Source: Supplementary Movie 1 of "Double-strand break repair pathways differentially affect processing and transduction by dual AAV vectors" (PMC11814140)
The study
The authors ask how host-cell DNA repair factors affect what happens to recombinant AAV vector genomes in the nuclei of cultured human U2-OS (osteosarcoma) cells.

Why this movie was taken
It is one of three live recordings (Movies 1-3) of cells given B02, an inhibitor of the repair protein Rad51; Movies 4-6 are the DMSO controls. Cells stably express LacI-mNeonGreen at a low level, with a nuclear localisation signal. It binds lacO sites, and each vector genome carries 64 of them plus an mScarlet cassette, so double-stranded vector genomes can be detected by mNeonGreen signal; unbound protein is free in the nucleus. Cells had B02 for 8 h, then vector (1e6 vector genomes per cell) with B02. Single greyscale panel, mNeonGreen only: maximum projection of a 10 µm stack, spinning disk, one frame every 6 min. Imaging began about 4 h after vector addition; the movie was cropped, cut to a substack and registered to hold nuclei steady, so its exact start time is unsure. 306 frames is about 30.5 h. No printed clock or scale bar.

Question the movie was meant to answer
How does the LacI-mNeonGreen signal in the nucleus change over time after vector is added in the presence of B02?

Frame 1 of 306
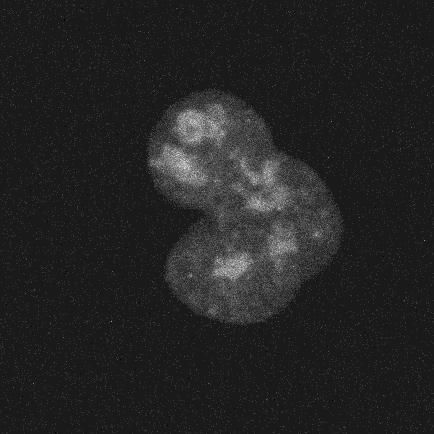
The system is the nucleus of U2-OS cells receiving AAV genomes. AAV delivers single-stranded DNA. From other work, capsids travel through endosomes to the nucleus and release their genomes, which the host must make double-stranded, by second-strand synthesis or by pairing of complementary strands, before they can be transcribed; repair factors then help circularise or join them. LacI binds double-stranded lacO, so each converted genome, with 64 sites, should gather mNeonGreen into a focus, while single-stranded genomes stay dark. B02 blocks Rad51, which drives strand exchange in homologous recombination, so the experiment asks how foci appear, grow or disappear with that activity impaired.

At this point the reporter is mostly unbound. LacI-mNeonGreen fills three rounded nuclear bodies, which could be separate nuclei overlapping in projection or lobes of one misshapen nucleus. The broad, irregular brighter patches are probably nucleoli, where basic NLS-tagged proteins often collect through RNA binding; they are too large and diffuse to be individual vector genomes. One small spot in the right-hand body and a fainter one near the left edge of the lowest body could be early double-stranded genomes, but at this noise level they need to persist to be convincing. Conversion has therefore barely begun, or is not yet detectable.

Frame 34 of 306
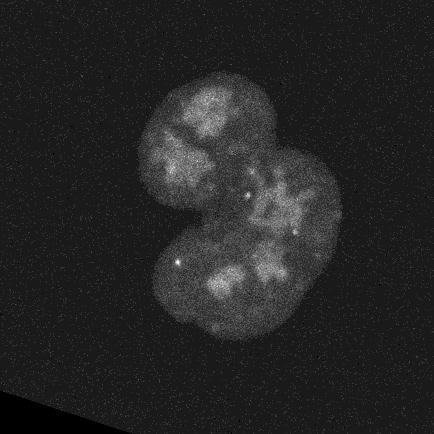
Double-stranded vector genomes are now accumulating in the nucleus: over about 3.3 h, LacI-mNeonGreen has gathered into three compact foci. The faint spot near the left edge of the lowest body flickers in and out for the first 1.5 h, then is bright and steady from about 1.8 h, so it was probably an early converted genome. A second focus appeared near the junction of the upper and right bodies after about an hour and shifted inward. The third lies at the edge of the right-hand nucleolus: a small spot is there on and off from the first frames, and becomes convincing after about 2 h, so this genome may also have been converted early but hidden against the nucleolar signal. The faint right-hand spot from the first frame cannot be followed with confidence.

LacI should fill an exposed lacO array within minutes, so the slow brightening may mean more sites became available, through further strand synthesis or the gathering or joining of several genomes; movement into and out of clear view could contribute. Foci therefore form despite B02, although Rad51 inhibition may be incomplete and this movie alone cannot show whether the rate changed. The large nucleolus-like patches reshape but persist, as expected for nuclear bodies rather than vector DNA.

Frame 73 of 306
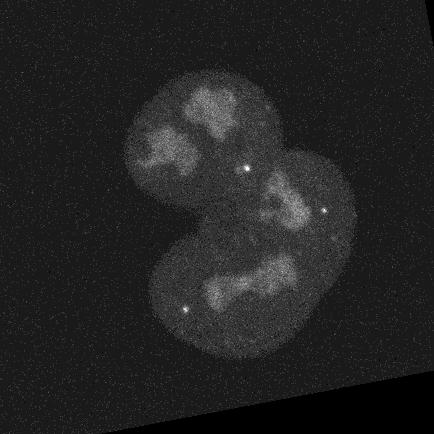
The nucleus is keeping its double-stranded vector genomes rather than rapidly accumulating more: over about 3.9 h the same three main LacI-mNeonGreen foci probably persist. Their intensities diverge. The focus near the junction of the upper and right bodies dims and then brightens sharply by the end, while the lowest body's focus is brightest early and weaker later. Further conversion or genome clustering could explain the late gain, but movement through the projected stack and changes in compaction remain alternatives. A fourth, faint focus appears near the right nuclear edge for roughly 1–2 h, then almost fades; one small genome cluster may have left view, lost LacI binding or been degraded.

The free reporter thins at the same time. The nucleoplasm and nucleoli dim by about a fifth, partly because the nuclear bodies enlarge in outline by roughly 10%, through growth or flattening; the summed free signal falls by only about 12%. The foci gain little as a group, so bleaching, turnover or lower expression probably contributes.

The foci move locally, as expected for DNA in a crowded nucleus. The central one stays beside a small diffuse nuclear body, perhaps by chance. The lowest body's two presumed nucleoli become bridged, consistent with nucleolar coalescence.

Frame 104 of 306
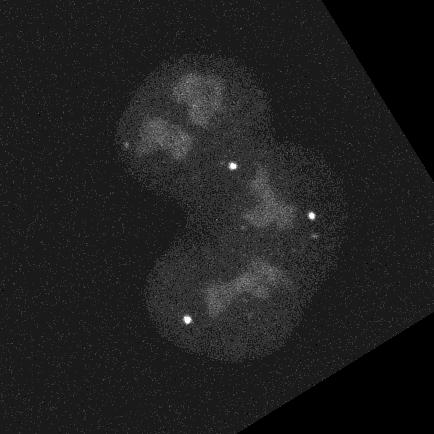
The nucleus is gaining LacI-bound vector DNA while its free reporter declines. Over about 3.1 h all three main foci brighten, their summed signal at least doubling, while the nucleoplasm and presumed nucleoli lose about 30% of theirs, over half of that in the last 0.8 h. Most of the focal rise comes in the second half: the central focus dips first and then climbs, the right-hand one rises steadily, and the lowest gains abruptly near the end. With so little reporter expressed, new lacO sites could be titrating it away from weak nucleolar binding. The visible foci alone do not account for it, however: in projection the free pool loses many times more signal than they gain. Bleaching, lower expression or binding to genomes too dim to resolve may therefore also drain the pool, though saturation and projection prevent a true balance. Neither bleaching nor lower expression would brighten the foci.

Because all three foci gain in place without visible mergers, ongoing second-strand synthesis or recruitment of vector genomes too dim to see separately is likelier than fusion of visible foci. Either would be proceeding despite B02.

The faint focus near the right nuclear edge recurs and is visible at the end, so its earlier near-disappearance was probably not loss. Another faint focus emerges at the upper body's left edge, probably a smaller genome cluster.

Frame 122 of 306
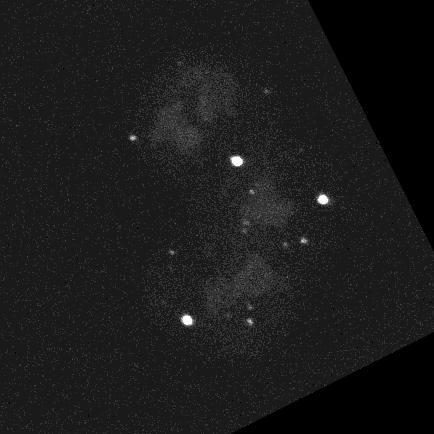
The nucleus is now making double-stranded vector DNA detectable at many sites while its free LacI-mNeonGreen pool falls fast. Over about 1.8 h the nucleoplasm drops to roughly a fifth of its level and the presumed nucleoli to about half, so they still hold a visible reserve. The three main foci brighten and broaden, although part of the broadening is display saturation. Around ten weaker foci become visible, mostly in the last hour, scattered through all three bodies, including beside the presumed nucleoli. A darker nucleoplasm makes weak foci easier to see, but the one at the upper body's left edge and the one near the right edge clearly gain signal, so LacI binding there is really increasing.

The free signal falls in all three bodies as the foci gain, which is what titration predicts and suggests the bodies share one reporter pool; a simultaneous fall in total reporter is not excluded. From here focus brightness may under-report new genomes, because sites compete for scarce LacI.

No discrete foci visibly fuse, and the small right-edge focus moves away from its large neighbour. Separate conversion events, probably second-strand synthesis or strand annealing, therefore fit best, and they continue despite B02.

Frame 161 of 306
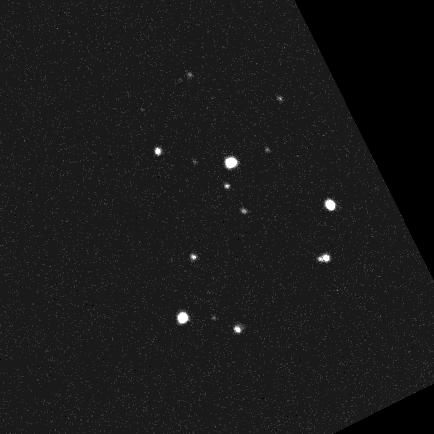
The nucleus has now lost its visible free LacI-mNeonGreen. The nucleoplasmic and nucleolar signal drops sharply within about 0.7 h and is gone by about 1.3 h, so the reporter that remains is probably held almost entirely by vector lacO arrays. The foci keep their overall arrangement as the pool vanishes, which argues against nuclear breakdown at mitosis.

The three main foci persist at about the same apparent size, though saturated. Several small ones brighten, including those at the upper body's left edge, the right edge and the lower body. With no visible reserve, they may be capturing newly made LacI or molecules released from other sites. A few of the faintest foci fade, and there is little net increase in number; scarce LacI could hide further conversion, so this need not mean that conversion stopped.

Some vector genomes have also begun to gather. Above the lowest main focus two faint foci approach, touch and part, then about 2.2 h in become one that stays single. Its signal equals the sum of the two at the moment of joining, which favours coalescence over loss of either, although overlap in depth is possible.

The right-edge focus and its weaker neighbour also converge until they touch, but two peaks remain, so this may be projection overlap or the start of clustering, not proven joining.

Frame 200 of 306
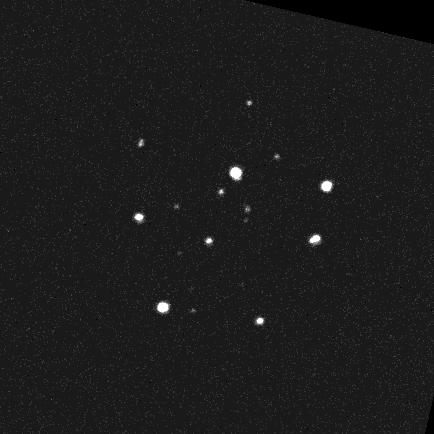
The nucleus is holding on to its double-stranded vector genomes, with no sign of mass conversion or loss. Over about 3.9 h the three main foci and most of the smaller ones persist, and the unbound LacI-mNeonGreen pool stays invisible while total focal signal rises slowly. New reporter is therefore probably being made and absorbed by unfilled lacO sites. A few very faint foci hover near the noise, and scarce reporter would still hide further conversion.

Small clusters keep joining. At the upper body's far edge two faint foci stay side by side for about 2.5 h, then become one, whose signal is close to the sum of the two and which stays single.

The right-edge pair shows that contact need not mean joining: the two foci separate within about 0.6 h, drift well apart, then approach and touch again at the end, which may be overlap too.

The outer foci of the upper body swing together around the central focus, much farther than the right and lower main foci shift. The upper body therefore seems to turn or deform relative to the rest and carry its vector DNA along, but the registration also turns the whole field by about 50° here, which limits this reading. The right-edge pair moves more independently, so it is probably less constrained.

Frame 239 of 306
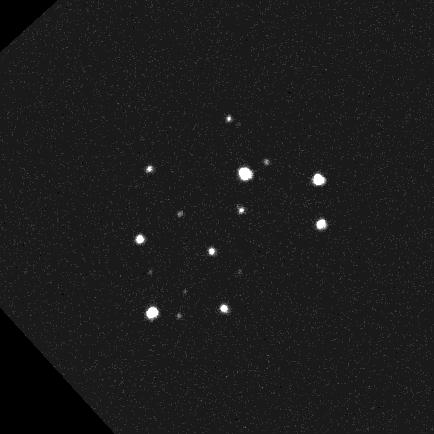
The nucleus continues to gather its double-stranded vector genomes into larger clusters. The right-edge pair becomes one compact focus within about 1.3 h and stays single for the remaining 2.6 h, unlike its earlier brief contacts. Two faint foci below the central one give way to a single brighter focus after about 0.7 h. Later, the small neighbour of the central main focus approaches, backs off, then about 2.5 h in disappears as the main focus becomes two-lobed; that focus then rounds up, remaining slightly broader than before. The number of detectable foci hardly falls, because other faint ones brighten into view.

Random chromatin-constrained motion followed by sticking, perhaps through shared proteins, could explain the joining. Covalent joining of genomes is possible, but overlap in depth is not excluded. The loss of separate foci therefore need not mean lost DNA. The free LacI-mNeonGreen pool remains invisible.

The registration again had to turn the field by roughly 50°, yet the main foci keep their broad arrangement. The nucleus or whole cell probably rotated, carrying all three bodies together, which favours one lobed nucleus over independent nuclei.

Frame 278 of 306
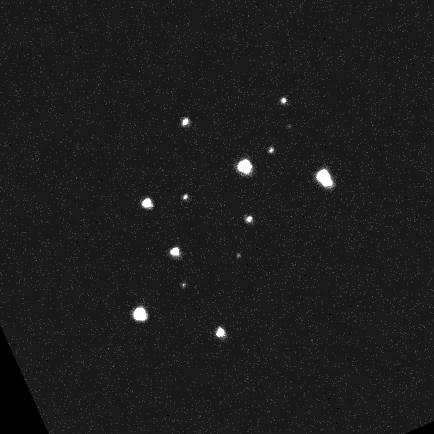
The nucleus continues to gather its double-stranded vector genomes, and now two large clusters appear to be joining. The right main focus and the right-edge focus stay apart for about 2 h, close most of the gap over the next 1.2 h, and by the end form one elongated LacI-mNeonGreen body. They have not rounded up, so contact or overlap in depth remains possible. A faint focus also drifts to the lowest main focus and is lost there, and another disappears beside a mid-sized focus that becomes slightly broader. Repeated approach followed by disappearance favours coalescence over degradation, though neither loss proves it.

Proximity alone is not enough: the central focus's remaining small neighbour stays separate. This and several other faint foci brighten, probably by binding newly made LacI or through further conversion, while the free pool stays invisible. Most foci circle the central one in the same direction, suggesting nuclear rotation or deformation, but the right pair closes independently of it. Clustering therefore occurs despite B02.

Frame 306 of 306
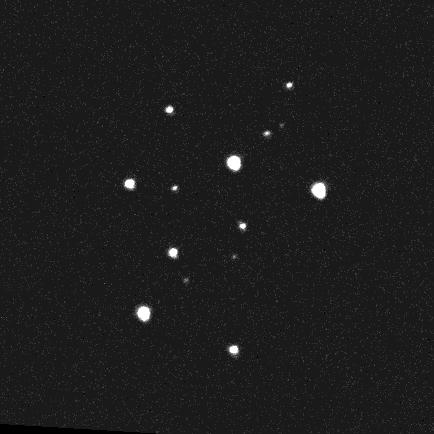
The nucleus ends the movie retaining its double-stranded vector genomes in clusters. Over about 2.8 h the joined right pair compacts from an elongated LacI-mNeonGreen body into a nearly round one within roughly 1.5 h, and no second focus reappears. This strengthens the case for coalescence, although saturation could hide two peaks, and the signal cannot show whether the genomes are covalently joined.

The other foci persist without a clear new merger or loss. The lowest main focus pushes out a small bud for about half an hour and then rounds up again, so a large cluster may hold several loosely packed parts. A faint focus below the central cluster nears its brighter neighbour, then parts again, so encounters do not always lead to joining. The registration turns the field by 25–30°, in the opposite direction from the large turn about 7 h earlier, while the foci keep their broad arrangement; this supports one nucleus that rocks rather than turning steadily.

In this cell, then, LacI-mNeonGreen went from a free pool to a few foci, then many, which partly coalesced and lasted to the end. Conversion and clustering thus occurred despite B02; whether B02 changed their rate or extent needs the DMSO movies.

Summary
AAV delivers single-stranded DNA, which the host makes double-stranded; LacI-mNeonGreen then binds its lacO arrays and forms foci. Times are from movie start, probably about 4 h after vector. At first the reporter was mostly unbound, filling a three-bodied, probably lobed nucleus and its presumed nucleoli. By 3.3 h three compact foci had formed, two of them traceable to faint early spots, and they persisted with fluctuating intensity at 7.2 h while the free signal slowly thinned. Between about 7 and 12 h they brightened strongly, roughly ten weaker foci became detectable, and the free signal fell steeply; it was invisible by about 13.5 h. Titration onto vector DNA probably contributed, but the visible foci gained far less signal than the pool lost. From about 14 h small foci met and joined, and from about 20 h larger ones did too, most clearly the right-edge pair and then the right main cluster with that product (about 24–30 h). The clusters lasted to 30.5 h, while their shared turning suggested nuclear rotation. Conversion and clustering thus occurred despite B02, although Rad51 inhibition was not measured here.

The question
With B02 present, nuclear LacI-mNeonGreen changed from a diffuse pool (frame 1) to three persistent foci (frames 34–73). These brightened and were joined by many weaker ones as the pool emptied (frames 104–137). Afterwards the signal stayed focal, its total rose slowly, and some foci apparently merged into larger clusters (frames 144–306), without mass loss. The movie answers the question clearly for the pattern in this nucleus, but only partly for amounts: saturation, scarce reporter and projection prevent counting genomes or separating new conversion from clustering. The DMSO cells (Movies 4–6) also lose their free pool and form foci, so the sequence itself is not a B02 effect. The three B02 cells end with more bright, saturated focal signal than the three DMSO cells, but three cells each, with different starting reporter levels, cannot establish how much B02 changed.

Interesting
First, the three earliest foci became the dominant sites. They may be favoured places for conversion or recruitment, or may simply have captured LacI before it ran short. Persistence is fairly certain, the cause is not. Nor is it known where the free pool went: in one DMSO cell it disappeared while the foci stayed dim, so bleaching, lower expression or binding to unresolved genomes may contribute. Higher LacI expression, an untransduced cell imaged in the same way, or DNA FISH at successive times would separate these.

Second, foci met repeatedly, but only some encounters ended in apparent merging. In two small, unsaturated pairs the joined focus carried about the summed signal of its parents, which favours coalescence; whether genomes became covalently joined is unknown. Unsaturated 3D imaging with two differently tagged vectors would test clustering, and long-read sequencing would test concatemers.

Third, no division was seen in about 30 h: the nuclear outline stayed intact while visible, and the foci later kept their broad arrangement. The cell may have been arrested by B02, vector load or its abnormal nucleus, or simply cycled slowly; AAV infection has been reported to cause G2/M arrest (PMC2765622). Confidence is moderate, since the outline vanished by about 13.5 h. A chromatin label and cell-cycle reporter, with untreated and DMSO controls, would test it.

